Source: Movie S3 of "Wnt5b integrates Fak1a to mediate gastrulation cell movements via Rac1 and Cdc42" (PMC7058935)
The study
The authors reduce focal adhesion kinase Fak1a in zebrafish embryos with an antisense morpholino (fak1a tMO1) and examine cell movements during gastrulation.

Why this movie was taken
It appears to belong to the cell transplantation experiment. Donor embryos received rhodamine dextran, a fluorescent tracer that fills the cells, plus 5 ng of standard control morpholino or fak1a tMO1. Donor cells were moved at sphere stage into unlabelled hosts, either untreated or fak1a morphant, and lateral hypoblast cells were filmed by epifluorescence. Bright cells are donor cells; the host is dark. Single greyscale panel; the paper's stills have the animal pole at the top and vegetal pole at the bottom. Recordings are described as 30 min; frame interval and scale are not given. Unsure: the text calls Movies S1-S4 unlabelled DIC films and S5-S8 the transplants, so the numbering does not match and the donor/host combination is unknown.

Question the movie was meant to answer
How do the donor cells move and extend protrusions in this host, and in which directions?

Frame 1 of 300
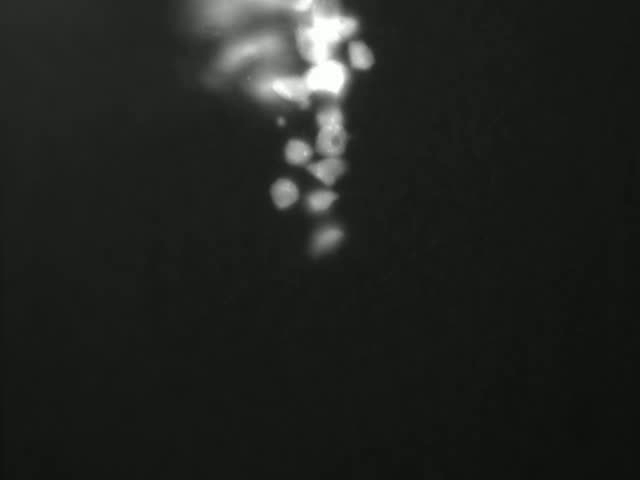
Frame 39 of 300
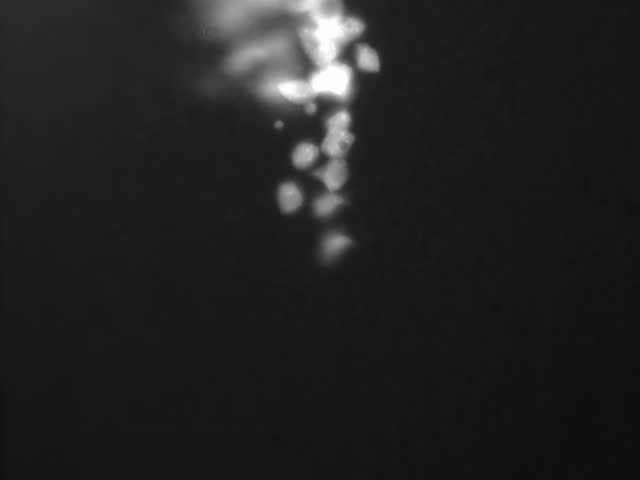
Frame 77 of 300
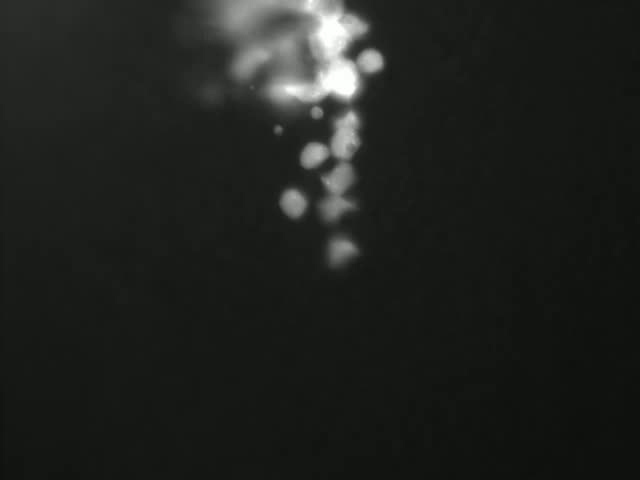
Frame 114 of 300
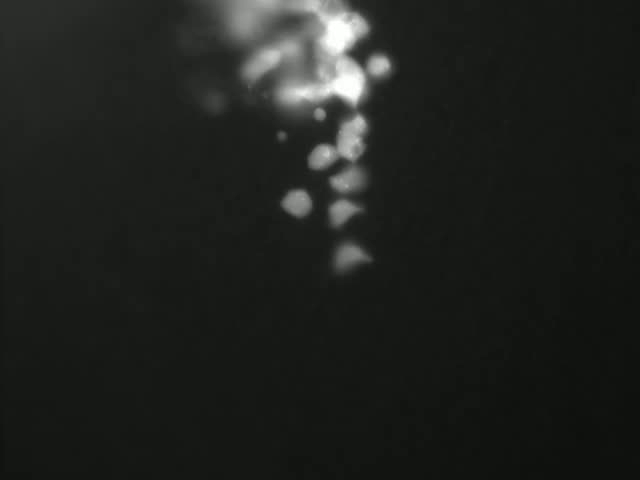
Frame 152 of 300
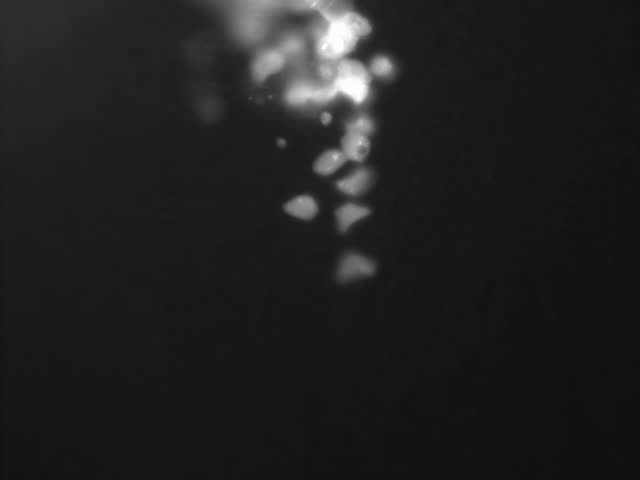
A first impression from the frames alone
A second set of labelled objects moves vegetally with almost no sideways travel, beside hypoblast donors that move sideways. Seen: by eye, the faint cell moves vegetally by nearly one and a half cell diameters and the isolated small body by about one, both with hardly any net sideways shift. The outermost speck also drifts vegetally without following the cluster, although its identity before about frame 137 is less certain. The faint cell and the body both slow to about half after frame 152. The file and round cells meanwhile travel about one and a half to two and a half diameters sideways. Inference: separate objects sharing one direction and one slowdown look like a coherent layer, perhaps epiblast, enveloping layer or yolk surface carried by epiboly, with the hypoblast sliding over it. Measured against that layer, the farther round cell moves animalward throughout: slightly before frame 152 and by roughly three quarters of a diameter after. The early 'vegetal' drift in my notes could then be passive carrying over an animalward and sideways crawl. This would also give the internal reference the summary said was missing.

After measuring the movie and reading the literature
Few labelled objects drift vegetally without converging
In one fish embryo, a small glowing fragment and a blurred cell drift downward without the sideways travel of the nearby migrating cells, which fits ordinary gastrulation movement but does not show which layer they are in.

What cannot be tested comes first: this is single-plane epifluorescence of one embryo, so no object can be placed in epiblast, hypoblast or yolk layer, and the cause of the shared slowdown is unknown. 

The movie matches Fig. 6a, control cells in an untreated host, dorsal to the right. Lateral hypoblast cells are expected to converge dorsally while epiboly carries tissue vegetally.

The contrast in direction is real but rests on few objects. Two of two fully tracked second-set objects, the free small body and the lower faint cell, move 32 and 34 px vegetally with 4 and -7 px sideways. Seven of seven others, six cells and another small body, move 39-64 px dorsally. Kymographs show the body and the faint cell moving without a tracker. The body and the farther round cell begin at the same horizontal position yet part by 38 px, and an affine field fits poorly, so drift or uniform strain is not enough.

Details need correction. The faint object is two cells; its travel is about one diameter; the speck counts only late. The slowdown, offered as the mark of a shared layer, occurs in nine of nine tracks; the leading hypoblast cell correlates with the body at 0.94, the faint cell at 0.95. It does not pick out a second layer.

Other results also count against one coherent layer. The distance between body and faint cell grows from 74 to 84 px. By eye the body is sharp and the faint cell blurred, although curvature could explain this. A second small body travels with the cells.

Measured against the free body, five of six cells move 18-33 px animalward, including the farther round cell as the reader said, but the leader moves only 5 px. This depends on accepting the body as a reference.

None of three other transplant movies repeats the split. In S5, also an untreated host, nine of nine objects go vegetally with no dorsal convergence, which speaks against generality. S6 leans the same way but overlaps; S4 is unreliable.

The best reading is ordinary: field-wide vegetal motion plus convergence of hypoblast donors, with two objects showing mainly the former. The source figures and passages contain no reference correction that I found. The principle is published: PMC9473572 corrected transplanted mesendoderm for epiboly and described cells dragged along by it. What remains is a caution, untested here, that raw donor velocities may include carrying.

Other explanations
(a) Drift or rolling alone, under 5%: slowdown in 9 of 9 tracks is for it; a 38 px sideways difference at the same x is against. As a contributor to the vertical motion it is not excluded; the jitter test was uninformative (correlations at most 0.35).
(b) One coherent epiblast, EVL or yolk-surface layer, 20%: for, similar net vegetal motion and 0.95 velocity correlation; against, two objects only, spacing grows 74 to 84 px, focus looks different by eye (not measured; curvature may explain it), and the leader correlates 0.94 as well.
(c) Debris or non-migrating cells left within the hypoblast, not exclusive of the best reading (part of its 55%): for, the body looks as sharp as the round cells; against, nothing decisive without depth.
(d) Dorsoventral gradient of convergence in one layer, 10%: for, the faint cells lie ventrally; against, body versus farther round cell at the same x.
(e) Tracking or blur artefact, under 5% for body and lower faint cell, since kymographs show both; likely for the early speck and upper faint cell.

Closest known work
Nearest, opened: PMC9473572. Transplanted zebrafish mesendoderm tracks were corrected for epiboly with the margin or 3-5 labelled nuclei; toddler mutant cells were 'often dragged along with epiboly movements'. Same: carrying versus migration and reference subtraction. Differs: labelled references, toddler rather than Fak1a, ventrolateral cells after internalization. Left as new: only this one recording's unassigned objects.
PMC12227548 (passages): opposing flows around the anterior neural plate; different region.
PMC7058935 (source, passages): same movie, no correction found.
PMC8481280 (searched inside, no layer terms). PMC3102083 (abstract only).

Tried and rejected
Centroid tracking lost the nearer round cell, edge cell and faint cell; replaced by template matching with overlays. Other-movie seeds were first displaced by the 20 px sheet label, discarded and redone; S4 body and cell E, and some S6 bodies, still end off target. S6 jumps back to its start near frame 296, so tracking stopped at 290. Short-term jitter did not separate drift from tissue motion. Not done: measurement of focus, depth, host nuclei.

